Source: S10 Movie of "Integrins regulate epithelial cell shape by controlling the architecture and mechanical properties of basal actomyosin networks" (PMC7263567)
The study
The authors make mosaic egg chambers, with groups of follicle cells lacking the βPS integrin subunit (mys) beside control cells, and use live imaging, laser ablation and staining to test what integrins do for basal actomyosin and cell shape.

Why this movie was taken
By its caption and file order it is the control for the mys clone movie. The clones only lack the GFP clone marker and are not mys mutant. The printed labels (S10, Resille-GFP, GFP) do not give the clone genotype, so this cannot be confirmed from the frames. It is a live, cultured stage 10 egg chamber (the text says 10B), focused on the basal surface of the epithelium. Green is both Resille-GFP, which outlines cell membranes, and the GFP clone marker: GFP-positive cells are filled green, GFP-negative clone cells look dark. Single panel. The methods give z-stacks every 30 s for up to 1 h; no clock or scale bar is printed.

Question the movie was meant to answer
How do the basal surfaces of GFP-positive cells and of the GFP-negative cells they contact behave over time?

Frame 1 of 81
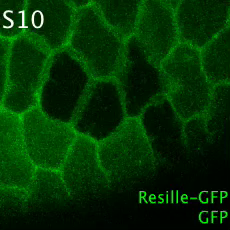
The follicular epithelium is a single layer of cells wrapped around the germline. We are looking at its basal side, where integrins (βPS with an α subunit) normally link each cell's actin bundles to the surrounding basement membrane. Earlier work shows that around stages 9-10 basal myosin II rises and falls over several minutes, so basal surfaces contract and relax while the matrix holds them in place. This tension is thought to restrain the egg chamber's width and help it elongate.

The mosaic asks whether neighbouring cells share that mechanical behaviour. If this is the control, the GFP-negative cells lost only the marker and should keep working integrins, so they should pulse and hold their area like their GFP-positive neighbours.

At the start the sheet is continuous: Resille-GFP traces closed polygonal borders, including around at least four GFP-negative cells, which are dark because they lack cytoplasmic GFP, not because they are holes. Their basal surfaces are broadly similar in size to those of neighbouring cells, with no obvious collapse or spreading. Borders fade along one side, probably where the curved epithelium leaves the focal plane, so areas there are unreliable. Neither actin nor myosin is labelled, so contractility must be inferred from changing cell outlines, and one frame cannot show pulsing.

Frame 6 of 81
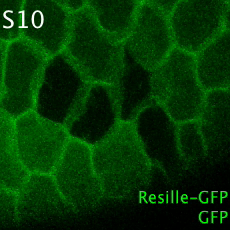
Basal surfaces on both sides of the clone border are shrinking on the minutes scale expected of basal contraction, while the sheet stays connected. Over about 2.5 minutes, if each frame is one 30-s stack, the upper central GFP-negative cell loses about a quarter of its clear basal area, and the lower central and leftmost ones lose about 14% and 11%. They therefore shrink together but by different amounts. The GFP-positive cell above them also starts to lose clear interior, while the GFP-positive cell bordering the upper central one bulges into its space. Basal actomyosin is probably tightening in the shrinking cells as some neighbours relax or are stretched, but this is only part of a possible cycle and does not show that they pulse.

Resille-GFP borders around the narrowing cells broaden into diffuse bands, suggesting that their lateral membranes tilt as the basal faces shrink. Borders across the sheet stay about equally sharp, which argues against simple loss of focus, though a small change in depth could still contribute. The lowest GFP-negative cell appears larger mainly because more of it comes into focus, so I would not call that spreading. Contacts persist, with no clear neighbour exchange or detachment.

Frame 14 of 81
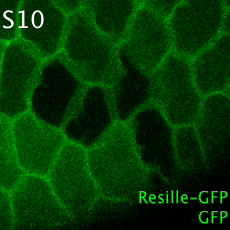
The upper central GFP-negative cell is now relaxing its basal surface after contracting. It kept narrowing for the first couple of minutes, then regained about a tenth of its reduced area, and the GFP-positive neighbour that had bulged into it gave ground. That reversal is the first real support for a pulse rather than one-way shrinkage, though one partial cycle is not yet an oscillation. Basal myosin in this cell probably peaked and then fell, letting tension from its neighbours and matrix attachments reopen it.

The two other well-focused GFP-negative cells turn around at nearly the same time. The leftmost and lower central ones reach their smallest clear areas within about a minute of the upper central cell and then widen by roughly 7% each. The GFP-positive cell above them shrinks in the same early minutes but does not clearly recover. Such shared timing could mean mechanical coupling, or a small common change in depth; border sharpness barely changes. Shape differs between cells: the leftmost rounds out its lower flank, leaving a notch above, while the lower central cell's left-hand notch deepens. Such lobed edges suggest that tension or anchorage varies along a single basal perimeter, but tilted, blurred borders could exaggerate them.

The whole sheet also drifts together, so displacement alone is not cell movement. Neighbour contacts persist, and no GFP-negative cell spreads or collapses.

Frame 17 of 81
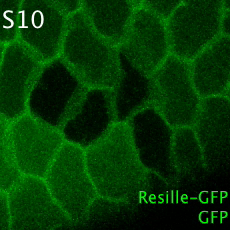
The GFP-negative cells are adjusting parts of their basal outlines more than their overall area. Over about 1.5 minutes, the leftmost cell progressively loses the notch in its upper flank, and that edge becomes nearly straight. Such a quick recovery suggests a temporary local imbalance in cortical tension or matrix anchorage, probably evened out as actomyosin pull changed, rather than a lasting defect in attachment. A small tilt of the lateral membrane through the focal plane could also contribute.

The lower central cell shortens slightly as its top flattens, but keeps its left-hand notch, so its edges are not changing in step with its neighbour's. The upper central cell stays about as wide as before: its relaxation has slowed or paused, and a second contraction has not begun.

The GFP-positive cells nearby also hold their basal areas, and all contacts persist. The sheet keeps drifting slightly in the direction it was already moving, which is whole-tissue movement rather than pulsing.

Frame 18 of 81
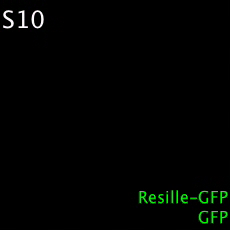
The follicle cells cannot be followed at this time point, because all tissue signal is missing while the printed labels remain. This is almost certainly a blank image, perhaps from an interruption or refocusing, and not a response of the epithelium. Resille-GFP at membranes and the clone marker in the cytoplasm vanish together in every cell within one step. Cell death or rupture would be expected to spread unevenly and leave debris or residual membrane, and bleaching from repeated scanning would dim the cells gradually, which the previous frame does not show.

The state of the basal surfaces is therefore unknown here: nothing shows whether the upper central GFP-negative cell stayed paused in its relaxation or began contracting again. If the tissue reappears, a sudden change in every outline could reflect a new focal depth or an unrecorded gap, so pulse timing should not be carried across this frame with confidence.

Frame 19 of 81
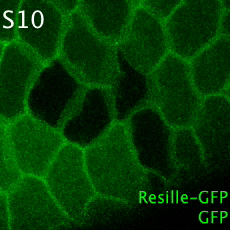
The epithelium is intact after the blank image, which supports an interruption in imaging rather than injury. Resille-GFP again outlines a continuous sheet, GFP-positive cells still hold their cytoplasmic marker, and the same four GFP-negative cells sit between the same neighbours. Ruptured cells would probably have lost cytoplasmic GFP or left gaps.

The local shapes noted before the gap are still recognisable. The leftmost GFP-negative cell keeps a nearly straight upper flank, so its smoothing has lasted, and the lower central one keeps its left-hand notch. The upper central cell remains open, with a thin tip wedged between two GFP-positive neighbours, so it has not obviously entered another strong contraction. Its tension and matrix attachments are probably near balance for now, but actomyosin is unlabelled.

The broad Resille-GFP band between the leftmost and lower central cells probably reflects tilted lateral membranes. Because the blank hides any intermediate change, pulse timing remains uncertain across it.

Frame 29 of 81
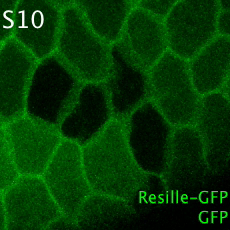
The epithelium is making small, local adjustments, with no strong new contraction in the GFP-negative cells over about 5 minutes. The upper central one keeps nearly the same area, but midway its left border sends a short projection of signal inward, setting off a small lobe at its lower end. That could be a fold or protrusion of basal membrane, its own or a neighbour's, rather than narrowing of the whole cell. The lower central cell gains about 6% as its upper lobe broadens and its left-hand notch becomes shallower. The leftmost keeps its area as its outer flank straightens, and the lowest sharpens at its top. Neighbouring edges are probably balancing uneven actomyosin tension and matrix anchorage.

The two GFP-positive cells flanking the upper central cell's tip behave differently. In the one to its right, diffuse Resille-GFP spreads over the base and shrinks the clear interior until about two-thirds of the way through, after which a rounded interior begins to open again. The one to its left slowly gains about a tenth. The first may be contracting and then relaxing as its lateral membranes tilt, although a change in focal depth could look similar. If real, shape changes are not restricted to GFP-negative cells. All neighbour contacts persist, and the sheet's slight shared drift is not cell migration.

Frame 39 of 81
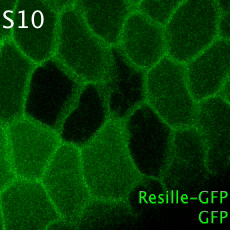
The GFP-positive cell to the right of the upper central cell's tip is reopening its basal surface. Over about 5 minutes its interior fills out and its broad, diffuse Resille-GFP borders sharpen, so its earlier narrowing was reversible. This fits relaxation after basal actomyosin contraction, with the lateral membranes becoming more upright. The GFP-positive cell below it also gains nearly a tenth and sharpens, so either both relax or a focal shift contributes. If real, GFP-positive and GFP-negative cells can both contract and recover.

The lower central GFP-negative cell gradually tapers its blunt upper lobe while its notch becomes shallower. The leftmost gains straighter edges and sharper corners, and the lowest widens slightly. Tension is probably being redistributed locally, without a shared clone rhythm.

The upper central cell keeps its overall span. The signal that had projected inward from its left border becomes thin strands, which by the end of the interval enclose a small pocket near its lower end. Its basal membrane is probably folding or ruffling, or a neighbour's protrusion reaches under it, so I would not call this a second contraction. Neighbour contacts persist.

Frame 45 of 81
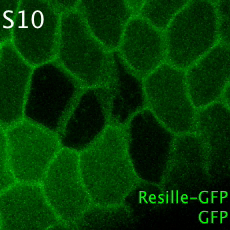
The lower central GFP-negative cell has evened out its basal outline. Over about 3 minutes, the left-hand notch it carried through most of the movie fades step by step, until that edge runs nearly straight alongside the leftmost GFP-negative cell. The leftmost cell lost its own notch much earlier, so local edge distortions can be reversible in both cells, on separate schedules. Cortical tension or matrix anchorage along this edge has probably become more uniform. Lateral membrane tilt may contribute, since the shared Resille-GFP band remains broad.

The lowest GFP-negative cell also becomes more angular without clearly changing area, as if its edges were pulled tauter between its corners. The upper central cell stays open, perhaps slightly slimmer toward its tip, but its blurred left border makes a second contraction unproven. The GFP-positive cell to the right of that tip keeps its recovered basal area. All contacts hold as the sheet drifts together, with no sign that the GFP-negative cells are detaching or collapsing.

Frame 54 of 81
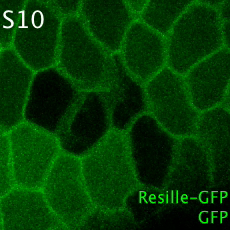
The upper central GFP-negative cell is losing clear basal surface again, mainly from its upper left. Over the first 3 minutes of this 4.5-minute interval, diffuse signal spreads in from the side of the GFP-positive neighbour above and removes almost a fifth of the clear area, which has barely begun to recover by the end. Borders elsewhere stay sharp, so overall defocus is unlikely. The cell may be contracting a second time, its lateral membrane may be leaning over, or the neighbour may be extending beneath it; without myosin or z-sections I cannot separate these. The strands around its lower pocket largely clear, and its border with the lower central cell sharpens.

The lower central cell draws in the lower part of its left edge, where a notch returns, so the smoothing I described last time was temporary. The change is small and local, and its total clear area hardly alters. The Resille-GFP band shared with the leftmost cell widens mostly into the lower central cell, while the leftmost keeps its area. Because both cells lack cytoplasmic GFP, the band is most likely tilted lateral membrane, perhaps pulled inward by local actomyosin.

The lowest cell rounds at its top with little change in area. The GFP-positive cell on the upper central cell's right flank also narrows modestly, by about 6%. All contacts persist, so the adjustments remain local rather than clone-wide.

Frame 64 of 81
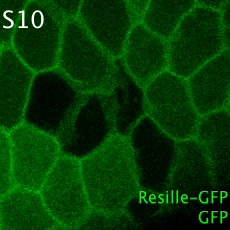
The GFP-positive cell along the right flank of the upper central GFP-negative cell is now reversing its recent narrowing. Over about 5 minutes it fills out and rounds, gaining roughly a tenth, while the GFP-positive cell above it narrows modestly toward its lower end as Resille-GFP borders there broaden. Basal actomyosin is probably relaxing in the first and tightening in the second, although membrane tilt or a focal change could contribute. Basal shape change, including recovery, is therefore not confined to the clone.

The upper central GFP-negative cell also regains part of its clear surface, by about a tenth. The diffuse signal over its upper left breaks up, opening a dark slit beside a thin curved strand, while its lower end narrows as the band shared with the lower central cell widens there. A retreating membrane fold or protrusion would fit this better than a continuing contraction, but the strand's owner cannot be told.

The lower central cell stays drawn in, its notch softening into a smoother taper. The lowest regains a pointed top midway and keeps it, with little area change, probably because tension on its upper edges shifted. All contacts persist.

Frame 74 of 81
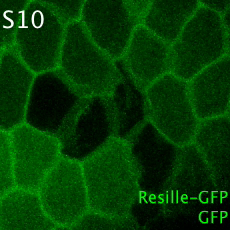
The upper central GFP-negative cell develops a lasting looped strand across its upper left, enclosing a clear pocket. Over about 5 minutes the clear area dips by about a tenth and begins to return, while the cell body stays open, so this looks more like membrane rearranging on its basal side than a full contraction. The strand could be a basal fold or ruffle, or a protrusion from a neighbour; other work describes intercellular filopodia at this surface through stage 9-10 (PMC7174421) and membrane ruffling from late stage 10B (PMC11001887), but nothing here identifies it.

The GFP-positive cell on its right flank changes shape without giving back the area it gained. It becomes more angular and its borders broaden, yet its basal area holds, so renewed contraction is not shown.

The lowest GFP-negative cell keeps its pointed top but loses several percent of its visible area, as its left flank bows in beside the bright GFP-positive neighbour and the band facing the upper central cell widens. Lateral membranes there are probably tilting, with the edge pushed or pulled inward. The lower central cell remains drawn in, and the leftmost shrinks only slightly. All contacts persist, so both cell types still make limited adjustments within a connected sheet.

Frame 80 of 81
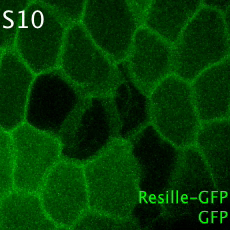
The upper central GFP-negative cell is holding its basal surface open, so the movie ends without sustained collapse of that cell. Over about 3 minutes its upper body clears further, and its clear area rises by more than a tenth while its lower end narrows slightly. Curved strands persist inside it and now outline more than one small pocket, probably basal membrane folds or protrusions in the section. Its Resille-GFP border with the lowest cell stays broad, though it looks a little crisper, so the earlier widening has not clearly reversed.

The lower central cell remains drawn in behind a broad band. The leftmost rounds its upper flank slightly as the GFP-positive cell above loses some clear interior, perhaps because local tension shifts between them. The GFP-positive cell right of the tip becomes rounder late in the interval, whereas its lower neighbour keeps its area.

Contacts persist, and both cell types show limited, partly reversible adjustments without clone-wide spreading or collapse. That fits the presumed control, but cannot confirm genotype or reveal myosin cycles.

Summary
Follicle cells normally use integrins to couple basal actin bundles to the basement membrane, so contraction pulls against an anchored base while lateral junctions transmit force to neighbours. Times assume 30 s per frame. Over the first 4.5 min the three well-focused GFP-negative cells shrank together, losing about a fifth of their summed clear area; the upper central one lost a third. All three turned around within about a minute of each other and partly reopened by 6.5 min. The leftmost smoothed its notch by 8 min. Frame 18 (8.5 min) is blank, but the same intact sheet returned at 9 min. A GFP-positive cell beside the upper central cell's tip narrowed by about 12 min and recovered by 19 min. Signal spread over the upper central cell until its clear area was about half the starting value at 25 min, then partly receded. The lower central cell smoothed its notch by 22 min and drew in locally by 26.5 min. A GFP-positive cell on the upper central cell's right flank narrowed by 26 min, regained about a tenth by 31 min and kept it. Contacts persisted to 39.5 min. Basal actomyosin probably drove much of this, but membrane tilt, overlap and focus also affect the outlines.

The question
The movie answers partly. GFP-positive and GFP-negative cells both make modest changes in basal shape, some reversible, while staying connected. The early shrinkage was shared by several cells; later changes were mostly local. The clearest GFP-negative reversal spans frames 1-14; GFP-positive examples are frames 19-39 and 47-63. By frame 80 the three well-focused GFP-negative cells show about 15% less clear area than at frame 1, mostly because the upper central cell is down by about a third; the leftmost ends within a few percent of its start. In the companion mys clone movie, by contrast, the GFP-negative area falls by about 70% over the same number of frames and nearly disappears later as GFP-positive cells spread over it. Nothing of that size happens here, which fits a control, although slight overlap onto the upper central cell cannot be excluded. Repeated oscillation is not shown. Frames 18 and 81 contain no tissue data, and no frame confirms genotype or myosin activity.

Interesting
1. GFP-positive cells bordering one side of the clone carry cytoplasmic GFP about 1.8 times brighter than those on the other side, after subtracting the level in GFP-negative cells. They may be a twin spot with two marker copies beside one-copy cells. Fairly sure; uneven depth dims the brighter group toward the curved edge. Quantify GFP through complete z-stacks and look for two discrete levels.

2. The border between the leftmost and lower central GFP-negative cells stays a broad band, and around frames 54-64 its lower part widens mostly into the latter. One edge may be pulled inward while the lateral membrane leans, or the cells may overlap basally. The band is certain, its cause is not. Reconstruct the border in z with a membrane marker, alongside labelled myosin.

3. Thin strands enclose small pockets inside the upper central GFP-negative cell, first near its lower end (about frames 25-50) and then as a loop in its upper left (about frames 61-80). Because they persist and reshape over minutes they are probably real membrane, either its own folds or ruffles or protrusions from a neighbour. Stage 9-10 follicle cells send filopodia into neighbours' cortex (PMC7174421), and posterior cells ruffle basally from late stage 10B (PMC11001887). Moderate confidence in the structures, low in their identity. Image membrane, F-actin and integrin together, with membrane labelled in only one of two neighbours.

